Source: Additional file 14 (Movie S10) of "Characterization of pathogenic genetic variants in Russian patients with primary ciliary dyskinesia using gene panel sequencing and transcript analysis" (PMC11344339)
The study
The authors examine 21 Russian families diagnosed with primary ciliary dyskinesia, combining clinical examination, gene-panel sequencing, transcript analysis, immunofluorescence and high-speed video microscopy of living respiratory ciliated cells.

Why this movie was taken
There is one such recording per proband. This one is from PCD-#10 II1, a 2-year-old boy homozygous for a frameshift variant in CFAP300 (c.198_200delinsCC), a gene linked to dynein arm preassembly and transport. Brushed airway epithelial cells (nasal or bronchial, not stated for this movie) in saline under a coverslip were viewed by phase contrast with a 40X objective; there is no fluorescent marker, and colours carry no label information. The camera was set at 124 frames per second and the files are slow-motion; the playback factor, scale and clock are not given. Cells were recorded in top and lateral projections. The first and last frames show different fields, so the movie may contain cuts.

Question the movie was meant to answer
Do the cilia of this patient's cells move, and if so, with what pattern, coordination and frequency?

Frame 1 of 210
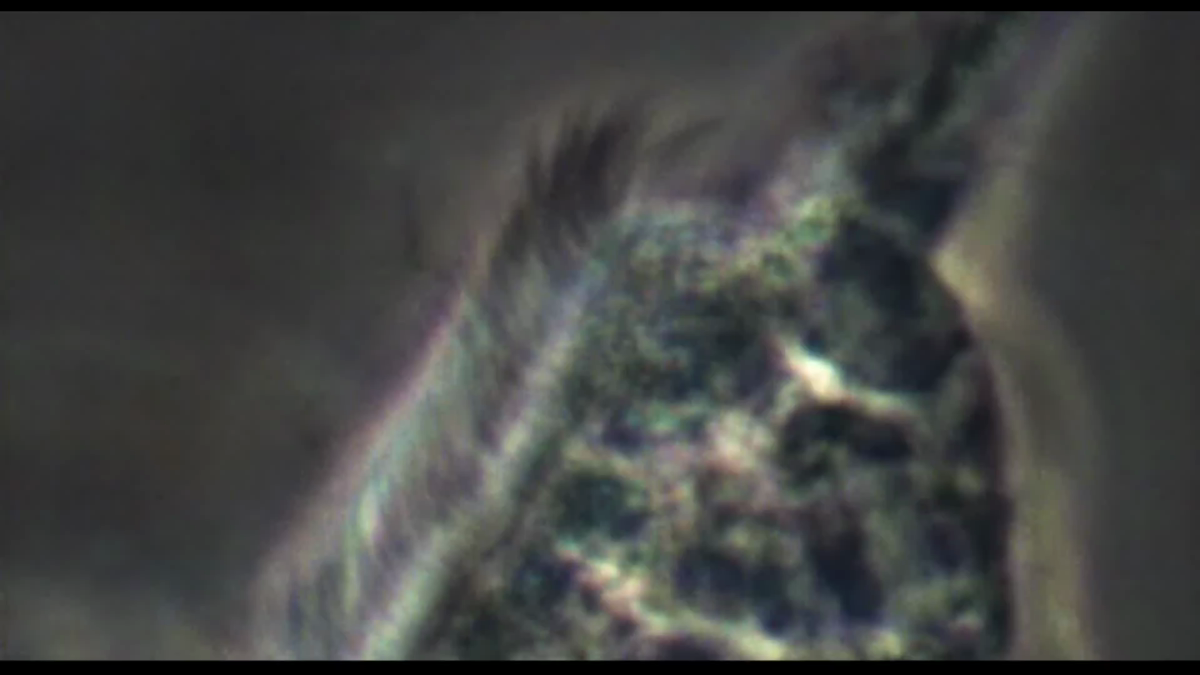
This is a clump of brushed airway epithelium seen side-on, with ciliated cells carrying a dense brush of cilia along their apical border. Each motile cilium is built on a microtubule axoneme, normally nine doublets around a central pair. Outer and inner dynein arms use ATP to slide neighbouring doublets, and the axoneme's linkages turn that sliding into bending. In healthy airway, neighbouring cilia beat roughly 10 times a second or more in metachronal waves that move mucus toward the throat. Dynein arms are assembled in the cytoplasm and then carried into the cilium. CFAP300 takes part in that supply, and in other patients its loss removes both outer and inner arms and leaves cilia largely immotile. This boy's homozygous frameshift probably does the same, and the recording tests whether his cilia can still bend.

The cells have clearly built cilia: a continuous fringe of fairly even height stands off the bright apical edge, and near the top of the clump the shafts separate into a tapered, slightly curved tuft. Ciliogenesis has therefore not failed outright, which fits a motor defect better than a loss of cilia. One frame cannot separate a stiff cilium from one caught mid-stroke, and phase contrast does not resolve dynein arms, so motility remains open.

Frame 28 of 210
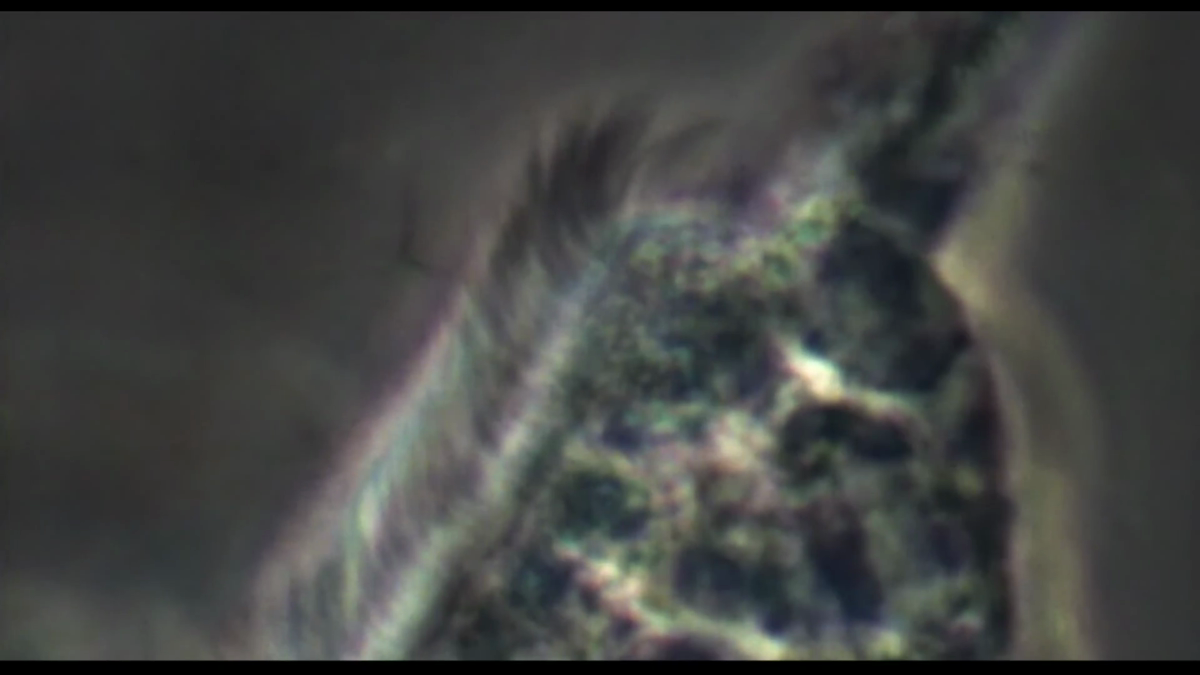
The cilia hold their posture instead of cycling through strokes. The tuft near the top of the clump keeps the same curve and tip positions at every moment sampled, and the fringe along the apical border shows no travelling wave. If each file frame is one camera frame, this interval is about 0.2 s, roughly two beats for a healthy cilium. A normal power and recovery stroke should have displaced the tips visibly, though the unknown playback factor means the real time could be shorter.

This weakens the "caught mid-stroke" reading of the first frame and favours stiff cilia. Axonemes lacking both sets of dynein arms would behave this way, because doublets that cannot slide cannot bend; the slight curve of the tuft is probably a passive resting shape. Dying cells could also stop beating, but the cell bodies stay intact in outline, with no swelling or blebbing. The movie shows stillness; the missing arms remain an inference from the genotype.

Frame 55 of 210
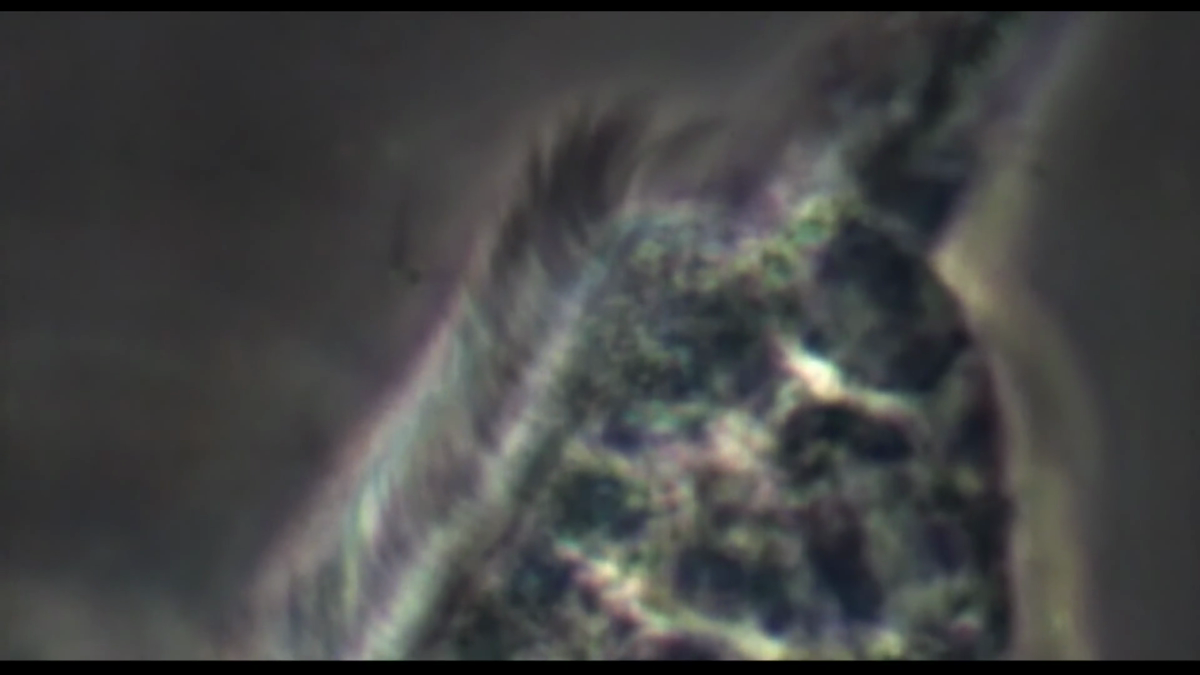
The cilia remain still, with neither a stroke nor a wave. The curved tuft keeps its curve and tip spacing, and shafts along the apical border keep their angles in every frame. If file frames match camera frames, stillness now spans about 0.4 s, some four beats at a healthy rate, so a regular beat cannot have been caught repeatedly at the same phase. A twitch smaller than the blur at the tips could still be missed.

One object does move. A thin L-shaped filament at the outer edge of the fringe, a bit over half as long as the brush is tall, slides sideways by less than a tenth of the brush height, and its long arm begins to tip toward the cilia. It may be a mucus strand or a loose cilium. It shifts without being carried along the border, as expected where no cilia drive a current, unless it is tethered. Its movement also shows that the recording advances through real time, so the stillness belongs to the cilia and is not a frozen image. Sustained, uniform immotility makes a pause in a few cells less likely and fits dynein-arm loss, but stillness alone cannot identify the molecular cause.

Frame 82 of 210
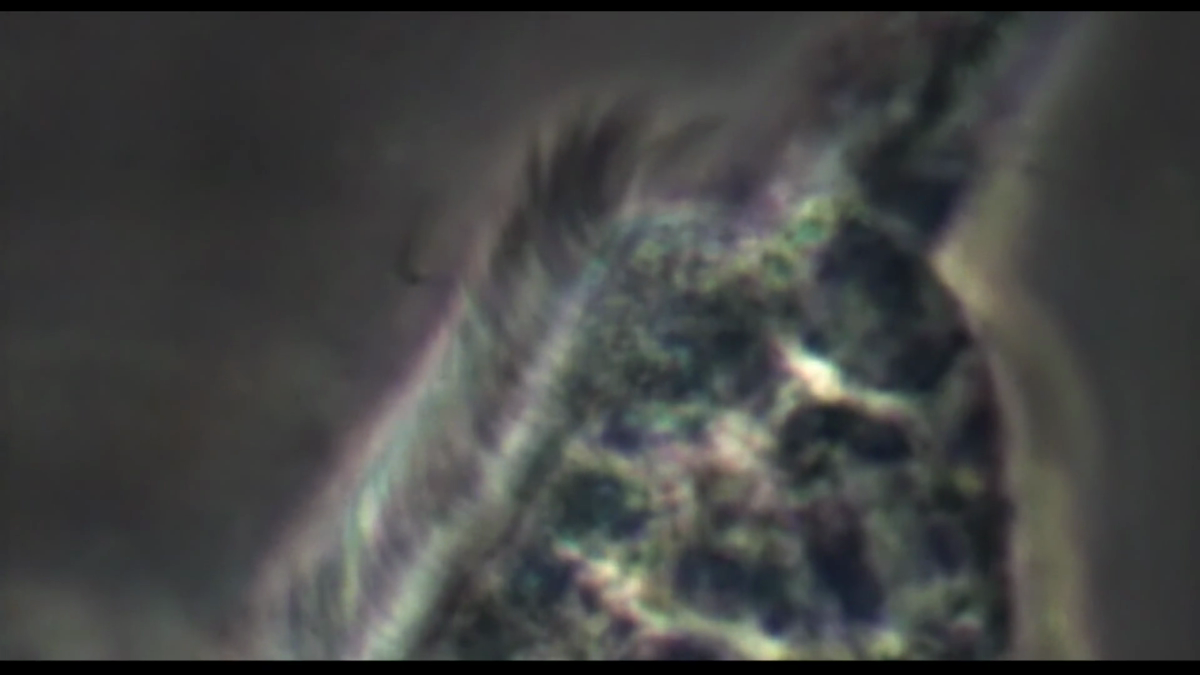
The cilia still do not beat. The tuft keeps its curve and the apical fringe its angles, and the ciliary brush varies no more than the cell bodies beneath it, which should not move on this timescale. If file frames match camera frames, stillness now spans about 0.65 s, some six healthy beats. Neighbouring cells along the visible border behave alike, as expected if a shared inherited defect, probably missing dynein arms, stops their axonemes from bending.

The L-shaped filament beyond the fringe goes on pivoting. Its long arm tips by roughly another 12 degrees toward the cilia while its corner stays close to the same spot, so it may be tethered there and driven by thermal motion or a weak residual current. A tethered filament could stay put even in a current, so its failure to be swept away is only weak evidence for absent flow. The case for immotility rests on the cilia themselves, in this one field; small or rare twitches elsewhere in the sample remain possible.

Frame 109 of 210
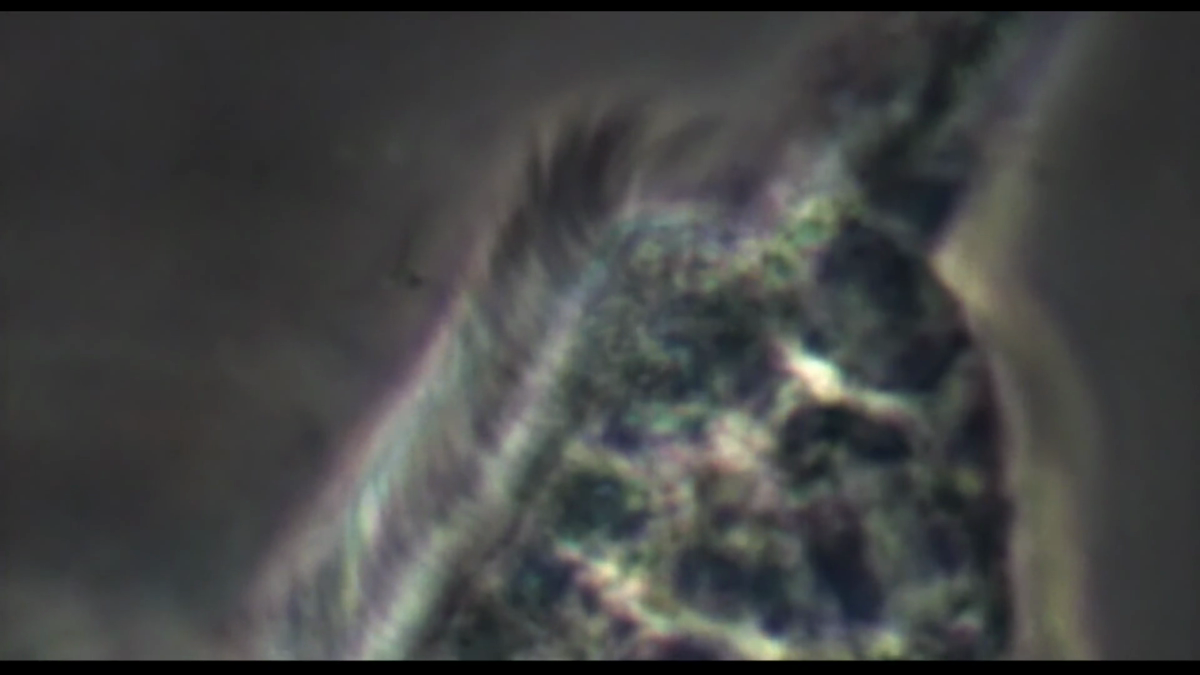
The cilia stay immotile: the tuft keeps its curve and tip spacing, and no wave travels along the apical fringe. If file frames match camera frames, stillness now spans almost 0.9 s, roughly nine healthy beats. The ciliary brush still changes no more than the cell interiors, whose granules and borders also hold their places. A rhythmic sway of the whole brush by as little as about 1% of its height should have stood out above the recording's noise, and none does.

That argues against a low-amplitude, stiff beat. Such beating was a real possibility even with this genotype: of three Finnish patients homozygous for the same CFAP300 variant, two had static or nearly static cilia, one of these with weak residual movement, and the third had stiff, unsynchronised beating at about 12 Hz (PMC9561811). This boy's cells resemble the static end of that range and fit axonemes with little or no working dynein, though the arms themselves remain unseen.

The filament beyond the fringe keeps its corner in place and tips only slightly further, while its long arm grows fainter, probably as it tilts out of focus. Slow, non-rhythmic pivoting of this kind needs no ciliary drive.

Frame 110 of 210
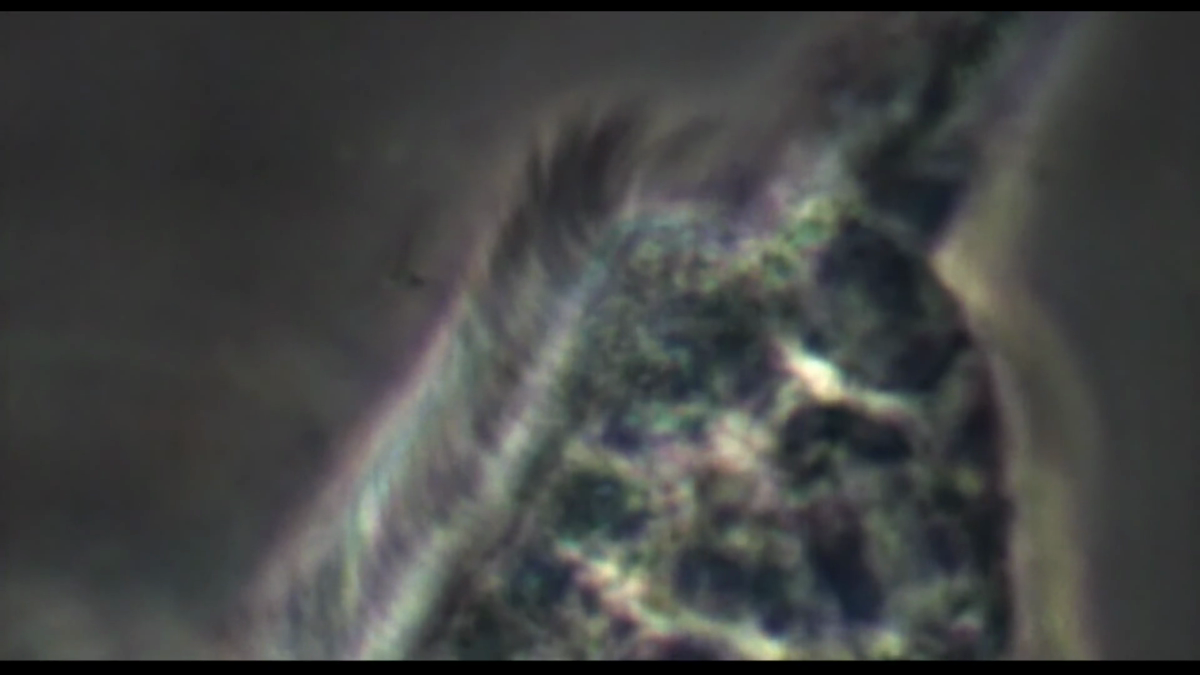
The cilia do not move between these two consecutive frames: the tuft keeps its curve and tip spacing, and the shafts along the apical border keep their angles. If file frames match camera frames, the step is about 8 ms, less than a tenth of a healthy beat. A cilium in its fast power stroke should still shift its tip noticeably in that time, whereas one pausing between strokes might not. This pair therefore adds little alone, but it agrees with the longer stillness and with axonemes that probably lack working dynein.

The slight change in fine texture is strongest in the cell interiors and reflects image sharpness, not ciliary bending. The small filament looks much the same in both frames, so its pivoting is slow compared with a ciliary stroke.

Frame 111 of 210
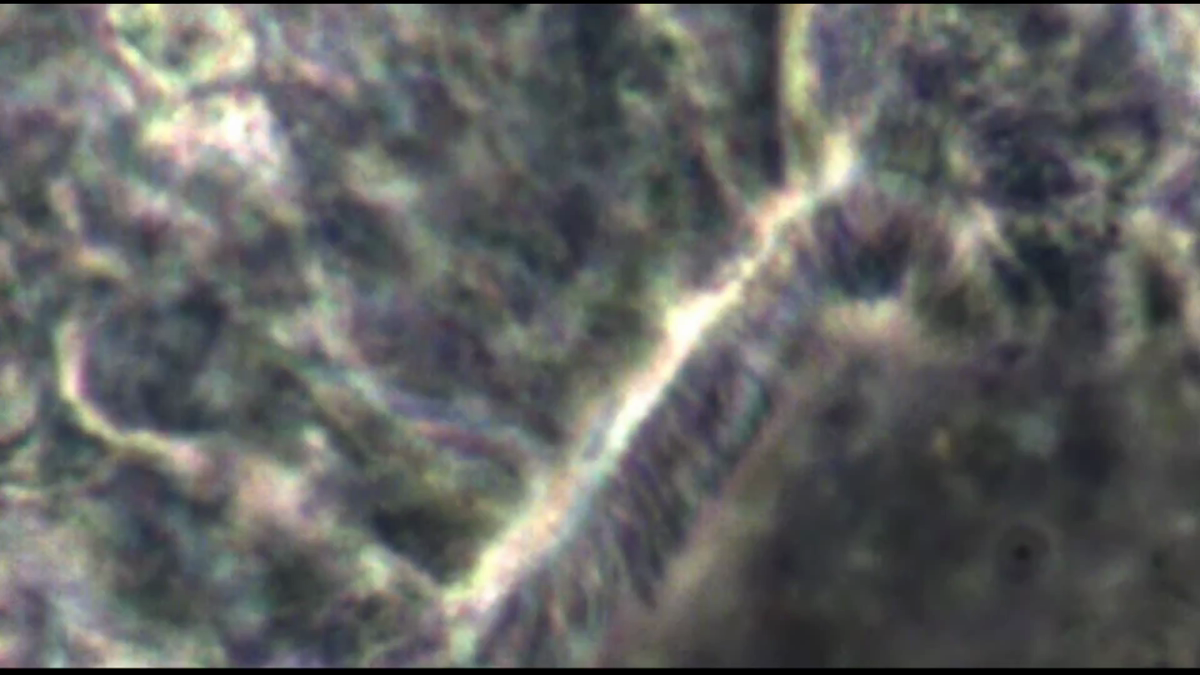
The recording cuts here to another group of this boy's ciliated cells, so the change between frames is not ciliary movement. The immotility seen so far belongs to the first group, about 0.9 s if file frames match camera frames.

These cells too have grown a dense ciliary brush. Slender, fairly evenly long shafts stand off the bright apical border, and cell boundaries run up to that border from the tissue behind. A second well-ciliated border supports the view that centriole docking and axoneme growth proceed despite the CFAP300 variant, leaving dynein supply as the probable fault. Neighbouring shafts share a similar slant, which could be a resting posture or one phase of a coordinated beat; a single frame cannot tell.

This field now tests whether immotility extends beyond the first clump. A small round particle in the fluid beyond the cilia may help show whether they drive any flow.

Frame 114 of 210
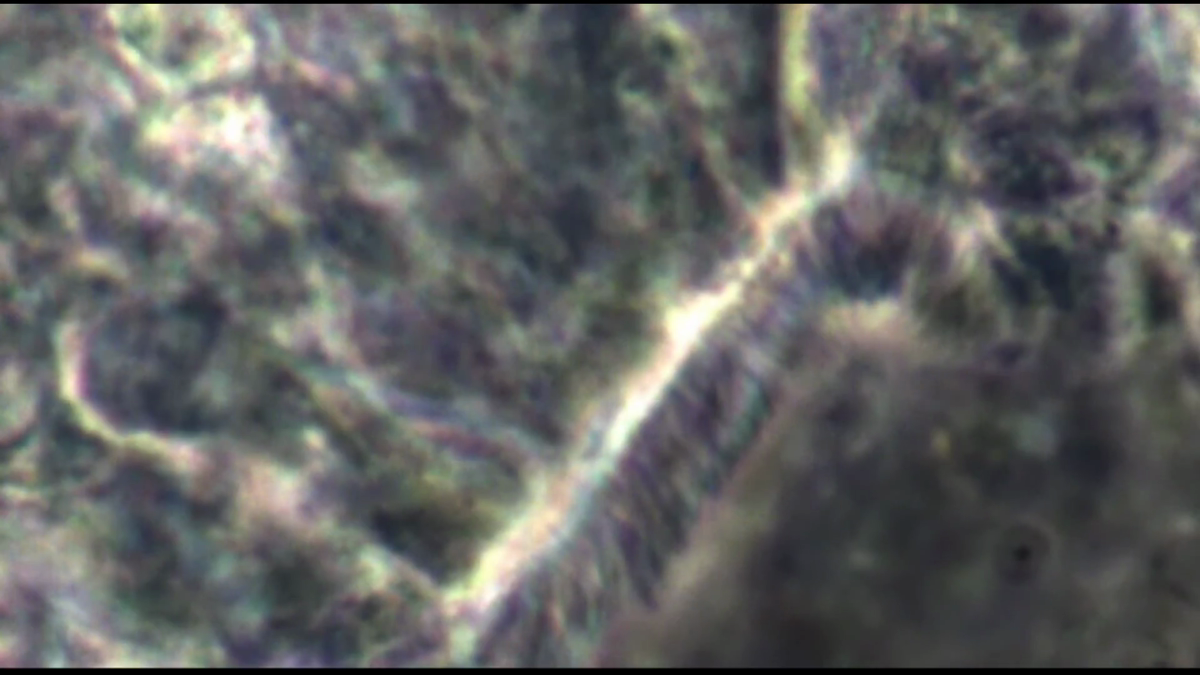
The cilia of this second group have not moved so far: shafts keep their shared slant and spacing along the apical border, and the fan of cilia where the border bends keeps its spread. If file frames match camera frames, this spans about 24 ms, roughly a quarter of a healthy beat. A power stroke should have swung the tips visibly in that time, and along a whole border a metachronal wave would normally put some cilia in that phase. The shared slant therefore looks more like a resting posture than one phase of a coordinated beat, as expected if these axonemes also lack working dynein, though the interval is still short.

The round particle beyond the tips also holds its place, which fits absent flow but is weak evidence over so little time. One scrambled frame in between is a recording fault, not a jump of the tissue.

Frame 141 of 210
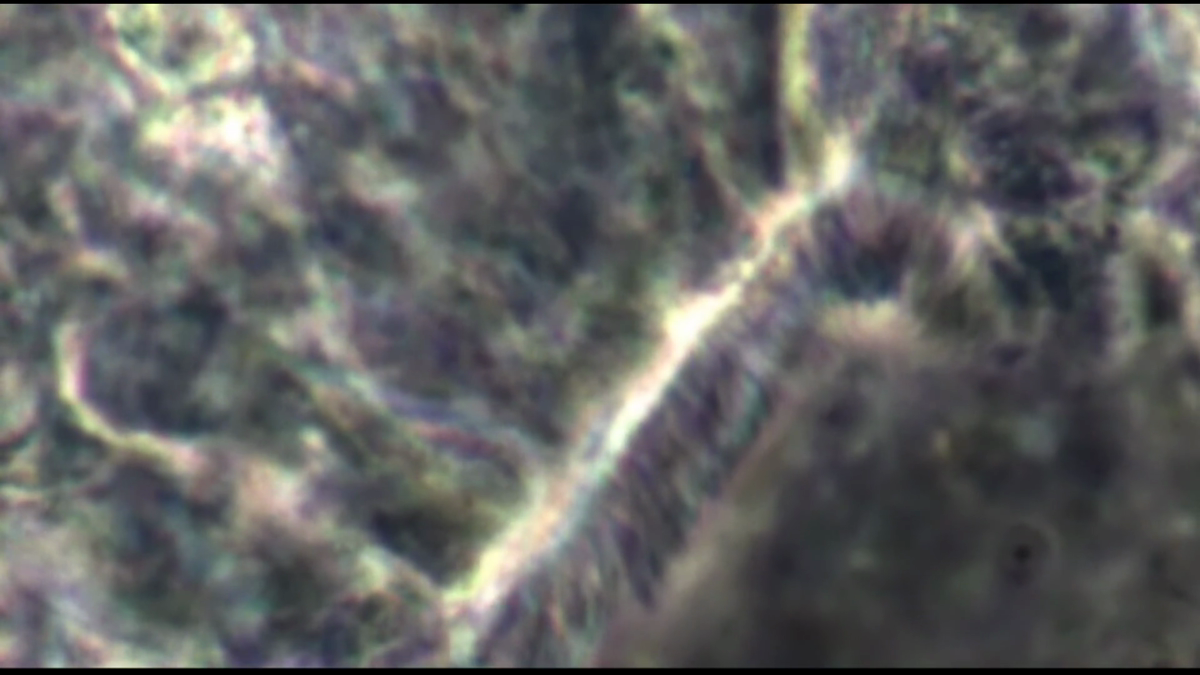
The cilia of this second group stay immotile as well. Shafts along the apical border keep their shared slant and spacing, and the fan where the border bends keeps its spread, with no wave passing through either. If file frames match camera frames, stillness here now spans about 0.24 s, roughly two healthy beats. That is long enough for every normally beating cilium to complete a full stroke, so the shared slant is best read as a resting posture.

Two separate ciliated borders now behave alike, which makes local damage to one clump a weaker explanation. Poor condition of the whole sample could still stop both. A constitutional defect, probably axonemes lacking dynein arms because CFAP300 is lost, fits best but is not shown here.

The round particle beyond the tips also stays in place. A nearby beating border would probably have displaced it, unless it is stuck to the glass.

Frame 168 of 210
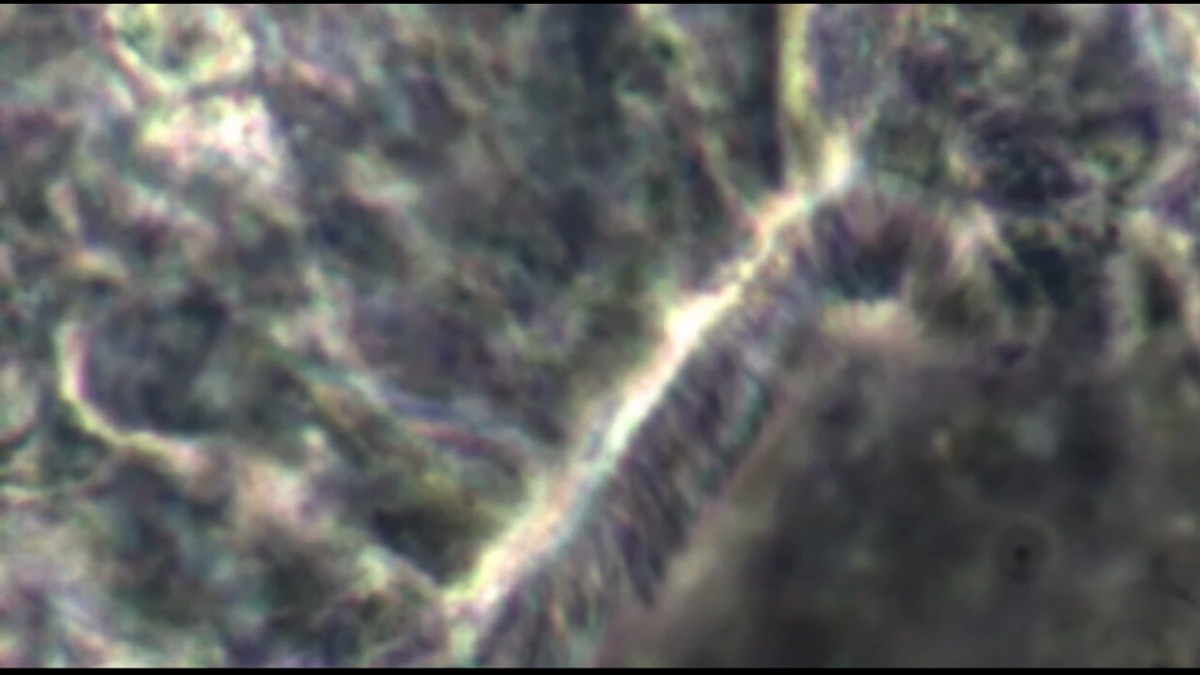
The cilia of this second group remain immotile. The shafts keep their shared slant along the apical border, and the fan at its bend keeps its spread. If file frames match camera frames, stillness here now spans about 0.46 s, some four to five healthy beats. Cells, cilia and faint specks in the fluid shift slowly together, by only about 1% of the brush height in this group so far. The whole specimen is therefore drifting passively, and no cilium bends relative to its cell. As in the first clump, this argues against a low-amplitude flicker and fits axonemes that probably lack working dynein.

The round, ringed particle takes almost no part in that drift, so it probably lies in the optics and I now give it little weight as evidence about flow. The faint specks nearby travel with the tissue and not along the border, which fits absent ciliary flow but could also mean that they are stuck to the glass. General loss of viability is still not excluded, although cell borders stay intact without blebbing.

